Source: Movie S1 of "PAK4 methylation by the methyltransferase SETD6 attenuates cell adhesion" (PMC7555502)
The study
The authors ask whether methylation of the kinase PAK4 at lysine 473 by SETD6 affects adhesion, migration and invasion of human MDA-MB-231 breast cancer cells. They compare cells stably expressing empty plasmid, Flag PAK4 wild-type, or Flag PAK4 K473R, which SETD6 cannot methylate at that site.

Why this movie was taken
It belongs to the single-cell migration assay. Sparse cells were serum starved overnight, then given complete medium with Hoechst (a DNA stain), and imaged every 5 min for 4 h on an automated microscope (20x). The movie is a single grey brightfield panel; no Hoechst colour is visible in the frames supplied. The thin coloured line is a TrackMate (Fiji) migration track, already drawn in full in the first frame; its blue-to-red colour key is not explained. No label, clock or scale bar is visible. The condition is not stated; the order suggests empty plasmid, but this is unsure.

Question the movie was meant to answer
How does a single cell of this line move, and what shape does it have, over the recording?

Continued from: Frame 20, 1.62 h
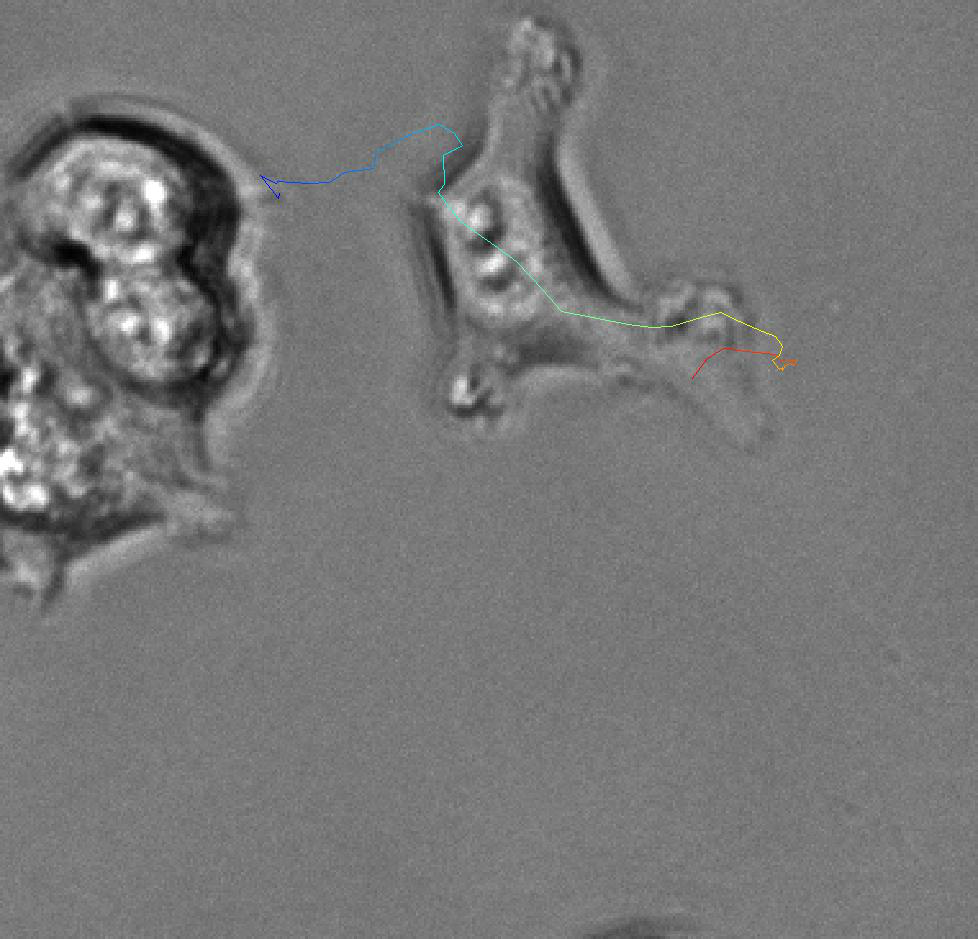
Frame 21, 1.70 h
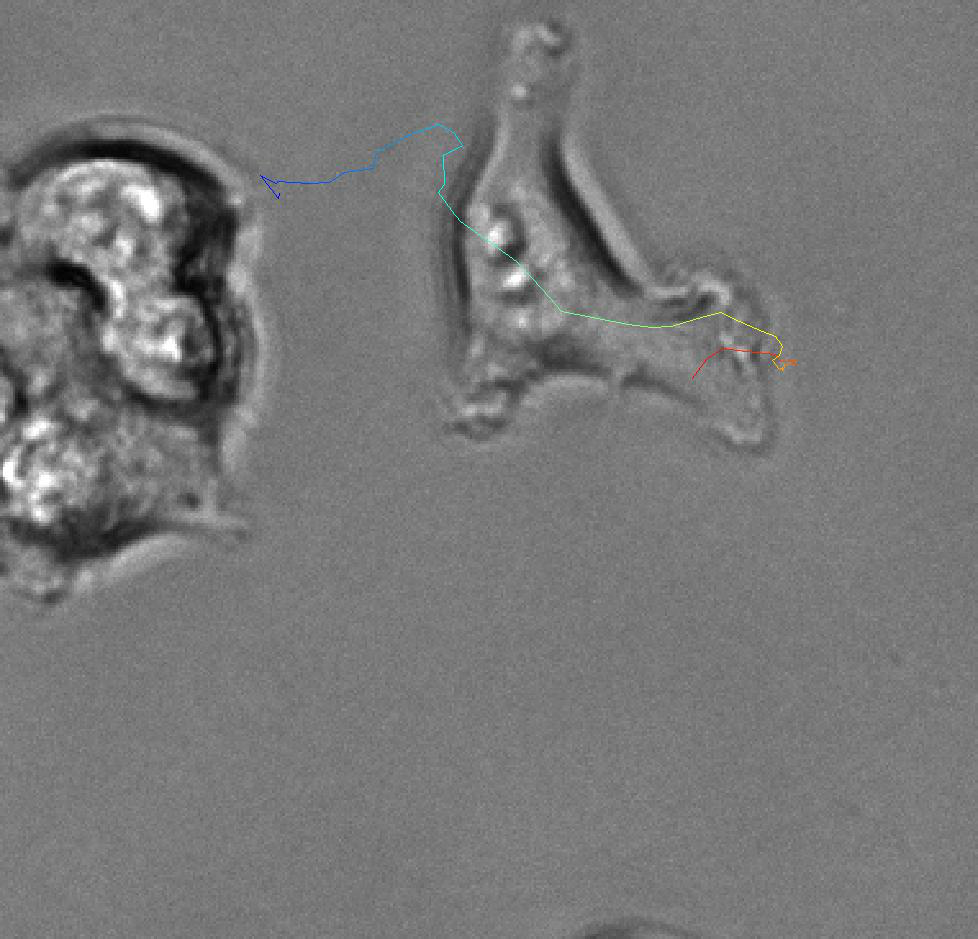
The cell now favours the long process, joining its separate protrusive patches into one broad leading edge. Its thin fan gains a clearer, ridged rim that runs almost continuously from the side ruffle to the far tip, and the zone behind it widens. Probably Rac-driven actin assembly now spans this edge, with new adhesions letting the body flow in. The nucleus, followed by its paired spots, moves clearly toward that end. The collapsed rear's taut edge follows and smooths out, as expected if actomyosin tension draws the body forward.

The flank arm stays extended, but its ruffled end shrinks to a narrow tip with a few small folds, so its revival at 1.62 h may be brief. The basal knob opens into a wider, low ruffle joined to the body, so it may be gripping after all.

In the clump, the living cells withdraw their broad lower fingers to a thin spike and a blunt knob. The two rounded bodies remain broadly joined, still without clear evidence of cytokinesis.

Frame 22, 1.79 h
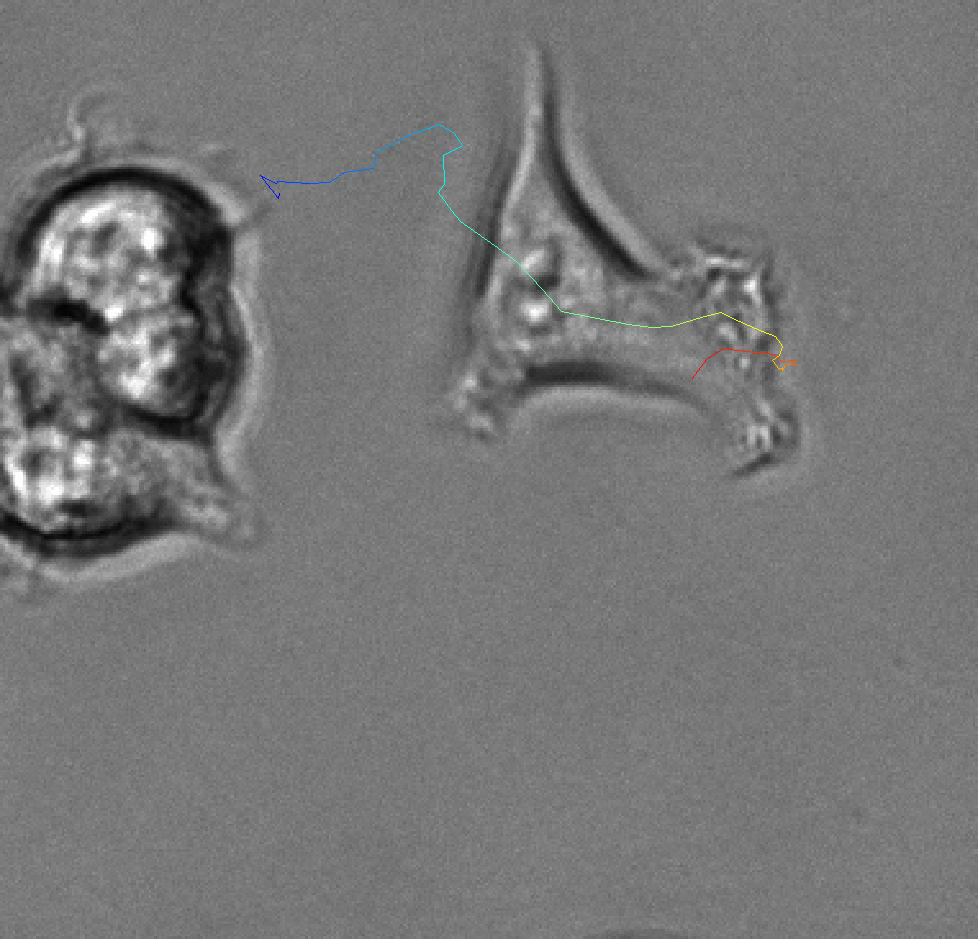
The cell commits further to the long process: its nucleus, tracked by the paired spots, moves clearly toward that end, and the taut former rear edge follows. The flank arm loses its last tip folds and becomes a smooth, slightly shorter spike, so its revival was brief. Protrusion has probably stopped there, leaving adhesions to hold a tail under actomyosin tension.

The broad leading edge did not stay unified. Its rim breaks into a large, spiky ruffle on the side nearer the flank arm and a smaller, thickly folded one at the far tip. Actin assembly has probably reconcentrated at these corners, with upward folding where the membrane grips poorly. The basal ruffle turns spiky and reaches slightly outward, so a rival protrusion persists. The edge between it and the far tip is a smooth arc, probably under tension.

In the clump, the living cells replace the thin lower spike with a broader sheet and extend a curled protrusion from the upper body. A faint seam now separates the rounded bodies, favouring two adjoining cells, though whether they are daughters is unknown.

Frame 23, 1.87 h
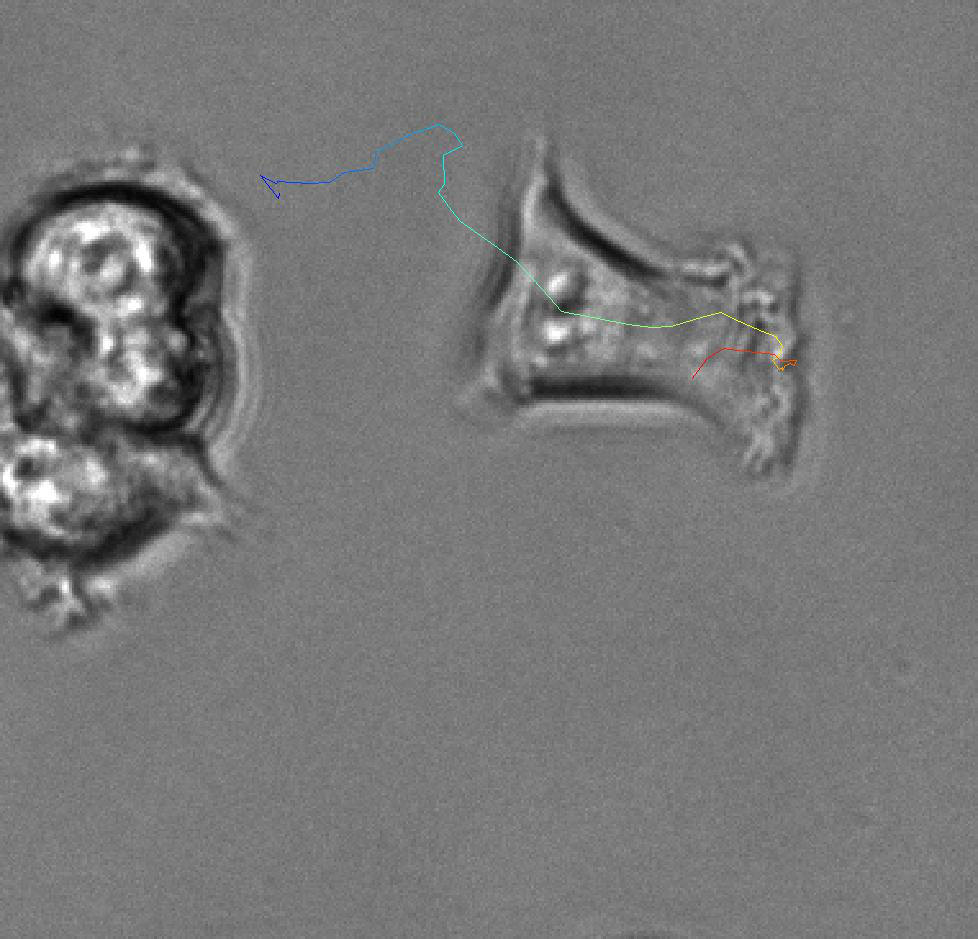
The cell settles into a clearer front-rear axis: the flank arm fails as a tail while the opposite edge unites as a front. The arm's smooth spike shortens by more than half its length within about 5 min, the abrupt pace expected when adhesions release under actomyosin tension. The basal ruffle loses its spikes and becomes a faint, flat corner, so that rival protrusion has gone quiet and probably remains only as a rear attachment.

At the front, the two separate ruffles give way to one nearly straight margin with folds along most of it, advancing slightly. Actin assembly has probably spread between the corners again. The nucleus, followed by its paired spots, moves forward and away from the collapsing arm. The arched edge between the basal corner and the front fills out to a straight line, probably as retracted cytoplasm enters the body.

In the clump, cells withdraw the curled protrusion and shrink the lower sheet, while branched fingers appear underneath. The seam I noted at 1.79 h is now indistinct, weakening the case for two separate cells.

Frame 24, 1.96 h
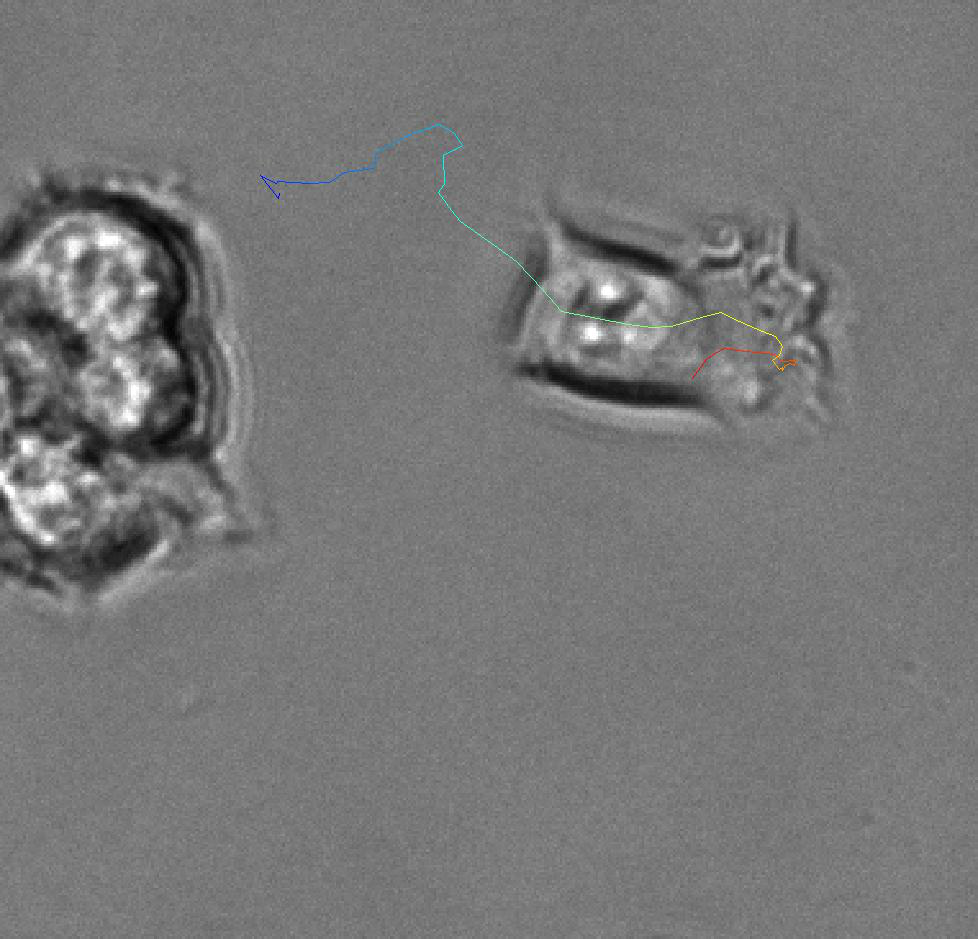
The cell now moves as a single compact unit: the rear releases at both corners while the front keeps advancing. The flank arm shrinks to a short point, and the basal corner pulls in to a blunt angle, so the rear attachment I suspected at 1.87 h has largely given way. The nucleus, followed by its paired spots, advances somewhat farther than the rear edge, so it is probably being drawn forward by the front as well as pushed by actomyosin contraction behind it.

The front moves outward but loses its straight margin. Spiky, curled ruffles gather on the side nearer the former flank arm, while the opposite front corner pulls in. Actin assembly is probably shifting toward the ruffled side, where some of the membrane folds up instead of adhering. The front-rear axis holds for now, but steering within the front does not.

In the clump, the cells withdraw the branched lower fingers. A notch between the two rounded bodies modestly revives the case for separate cells.

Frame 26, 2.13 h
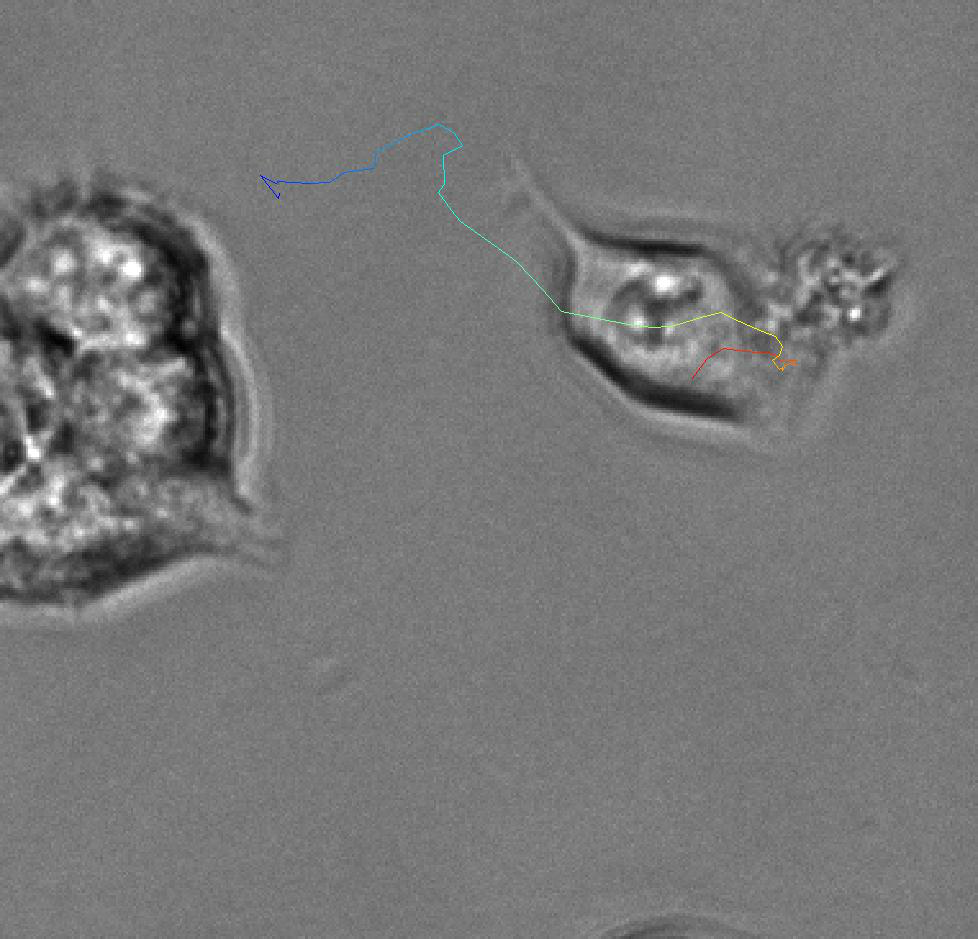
The cell concentrates protrusion at one front corner while its body keeps moving forward. The spiky ruffles on the side nearer the former flank arm first project straight outward, then gather by 2.13 h into a coarse, folded lobe beyond the earlier margin. The other front corner loses its folds and keeps only a faint, flat sheet. Probably branched actin assembly has narrowed to the lobe, where folding suggests weak adhesion.

The paired nuclear spots advance at a steady pace, and the basal corner is drawn into a slanting, taut edge, fitting continued actomyosin contraction. The flank arm, however, lengthens again into a thin process whose tip reaches farther back than at 1.96 h. Moving the body away cannot alone explain this, so it is probably renewed protrusion, though a faint retraction fibre coming into view is possible.

In the clump, a seam between the rounded bodies persists, strengthening the case for adjoining cells. Their lower fingers give way to a broad, smooth-edged sheet. Another cell's edge enters the field, still far off.

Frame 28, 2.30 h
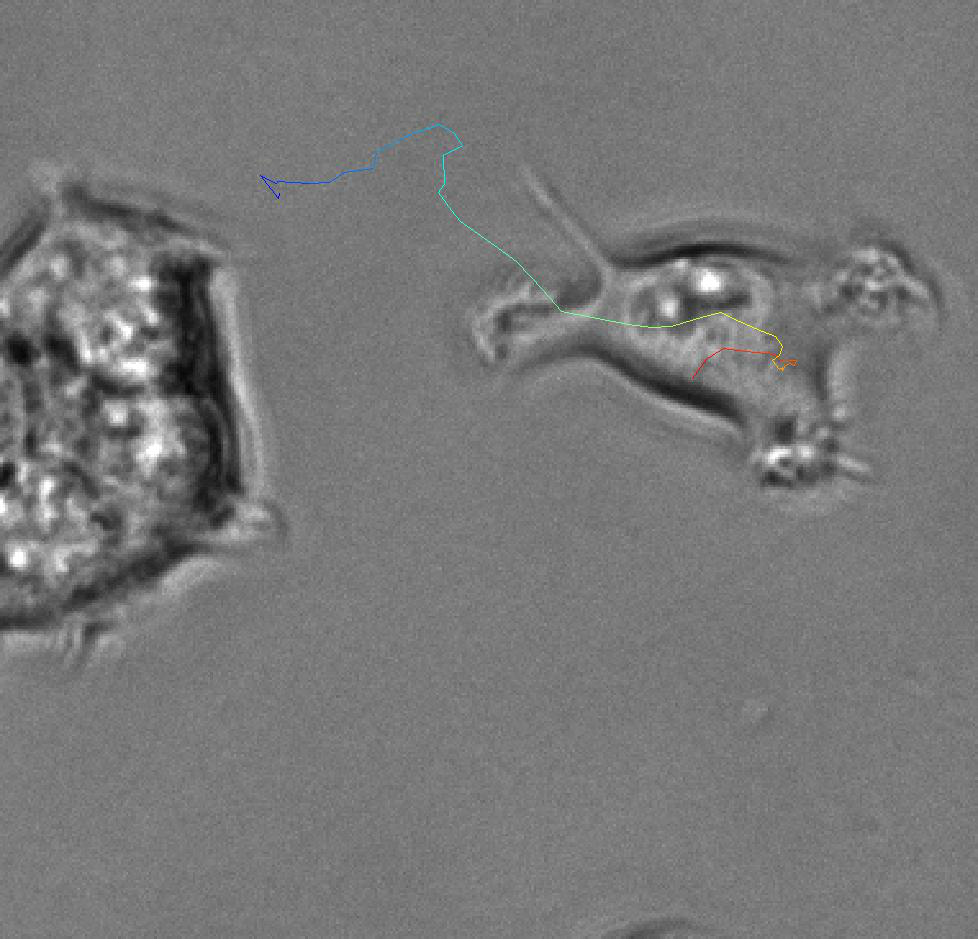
The cell breaks its front-rear axis again. Within about 5 min the rear edge beside the flank arm throws out a ruffle-tipped protrusion toward the clump. By 2.30 h its neck is thicker and its tip folded, but it reaches little farther, so burst-like actin assembly has probably outpaced firm adhesion.

The leading edge also splits. The quiet front corner erupts into spiky ruffles, the existing lobe gains a curved, fan-like rim, and the margin between them becomes a smooth, inward arc, probably under tension. The paired nuclear spots still move forward, so the front pulls harder for now. The flank arm stays thin and unruffled, its tip nearly fixed as the body leaves, fitting an adhesion-held tether.

In the clump, living cells ruffle along the lower edge, then partly withdraw. Their outer margin straightens between pointed corners, suggesting tension, and the notch between the bodies flattens, leaving their separation unsettled.

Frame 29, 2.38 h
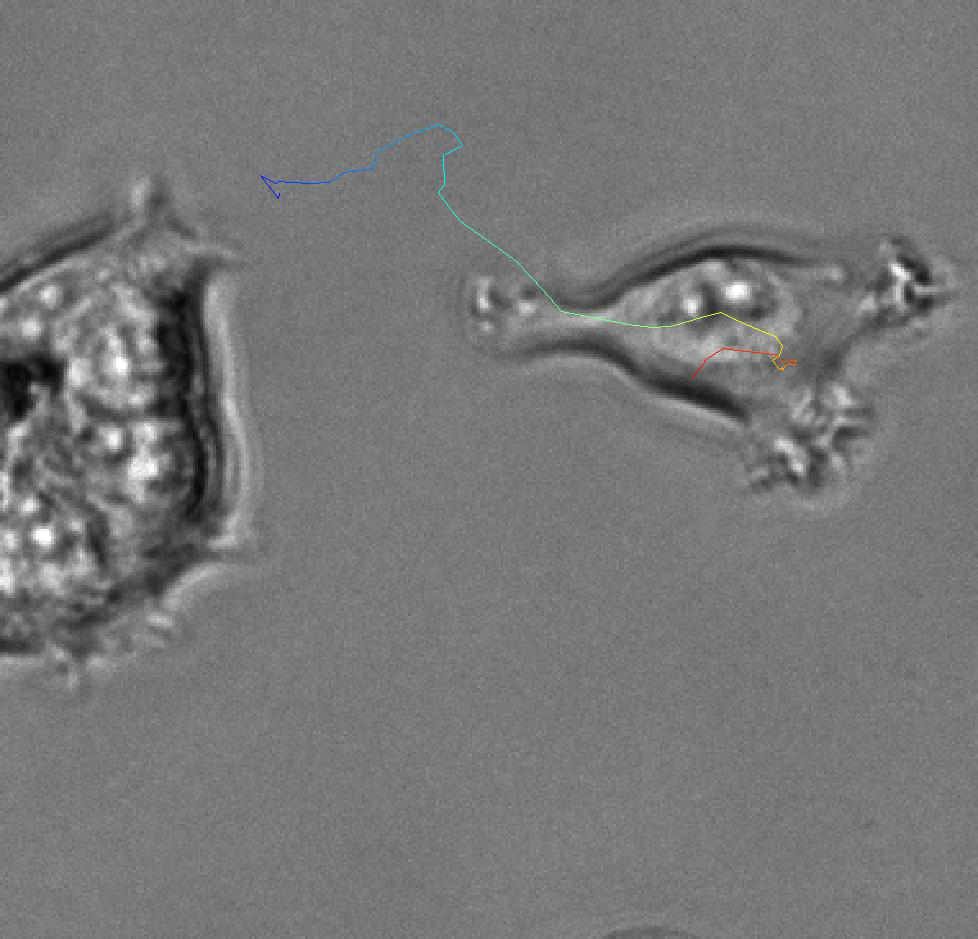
The cell exchanges one rear attachment for another while its body keeps moving forward. The thin flank arm disappears within about 5 min, leaving a smooth edge, probably because the last adhesions of that tether released and tension drew it in. The rear protrusion facing the clump loses most of its folds and shrinks to a small knob on a longer, thinner neck. Its tip barely moves as the paired nuclear spots advance, so it has probably gripped the substrate and become the new tail. This weakens my 2.30 h suggestion that it adhered poorly.

The two front corners still compete. The lobe on the former flank-arm side loses its fan-like rim and gathers into a compact, spiky ruffle. The other corner spreads ruffles toward it, while the quiet margin between them cuts deeper, suggesting that actin assembly remains confined to the corners.

In the clump, cells withdraw the ruffle at one outer corner and raise small spikes near the other, so protrusion is still shifting there too.

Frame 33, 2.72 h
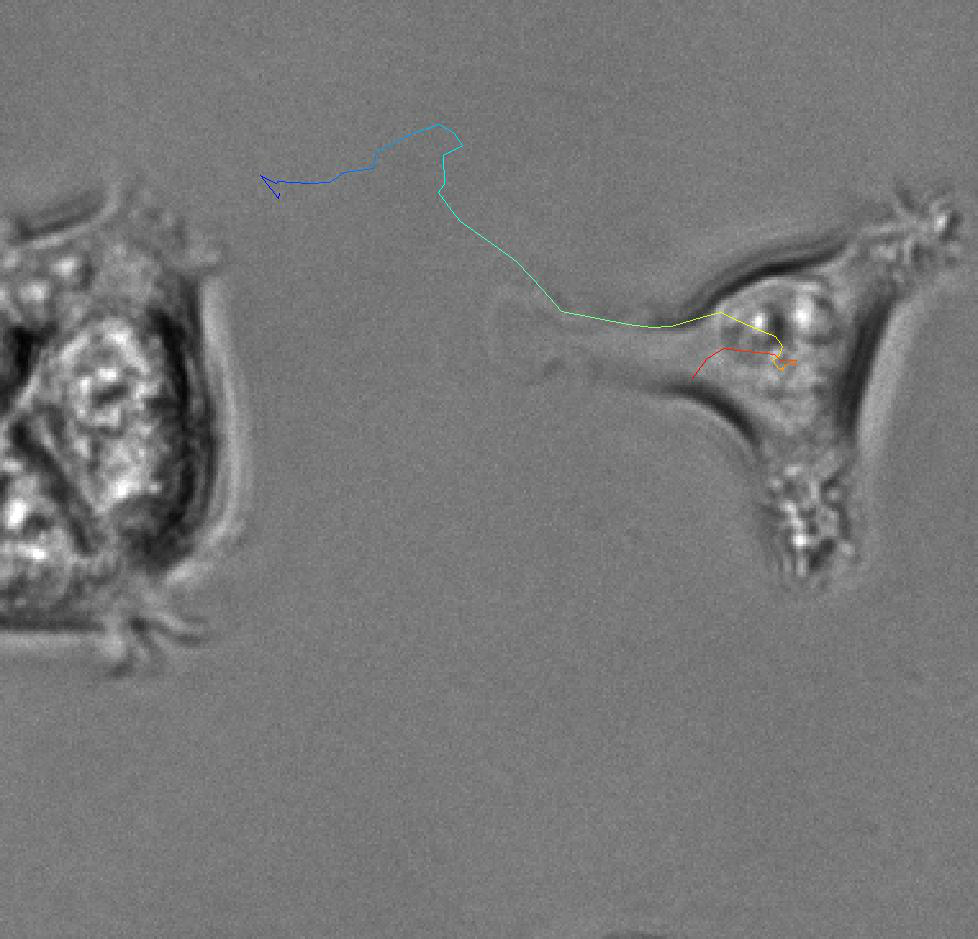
The cell turns its rear back into a front, becoming three-pointed. The tail first gives up its knob: it briefly fans out, then collapses by 2.55 h to a bare stalk drawn slowly forward. A small ruffle appears near the stalk's base by 2.64 h, and within about 5 min a broad, faint sheet spreads back past the stalk's old tip. That extension is probably Rac-driven actin assembly making a flat lamella, so my 2.38 h view of this process as the settled tail was premature.

The two front corners stay ruffled but pull apart, the one opposite the former flank-arm side lengthening into an arm. The margin between them smooths into a taut arc. The paired nuclear spots still advance, more slowly after 2.55 h, as opposing pulls would predict.

In the clump, the seam between the rounded bodies fades into one oval, nucleus-like region, while a diagonal cleft behind it deepens. The two bodies may therefore be one cell, with its neighbour across the cleft.

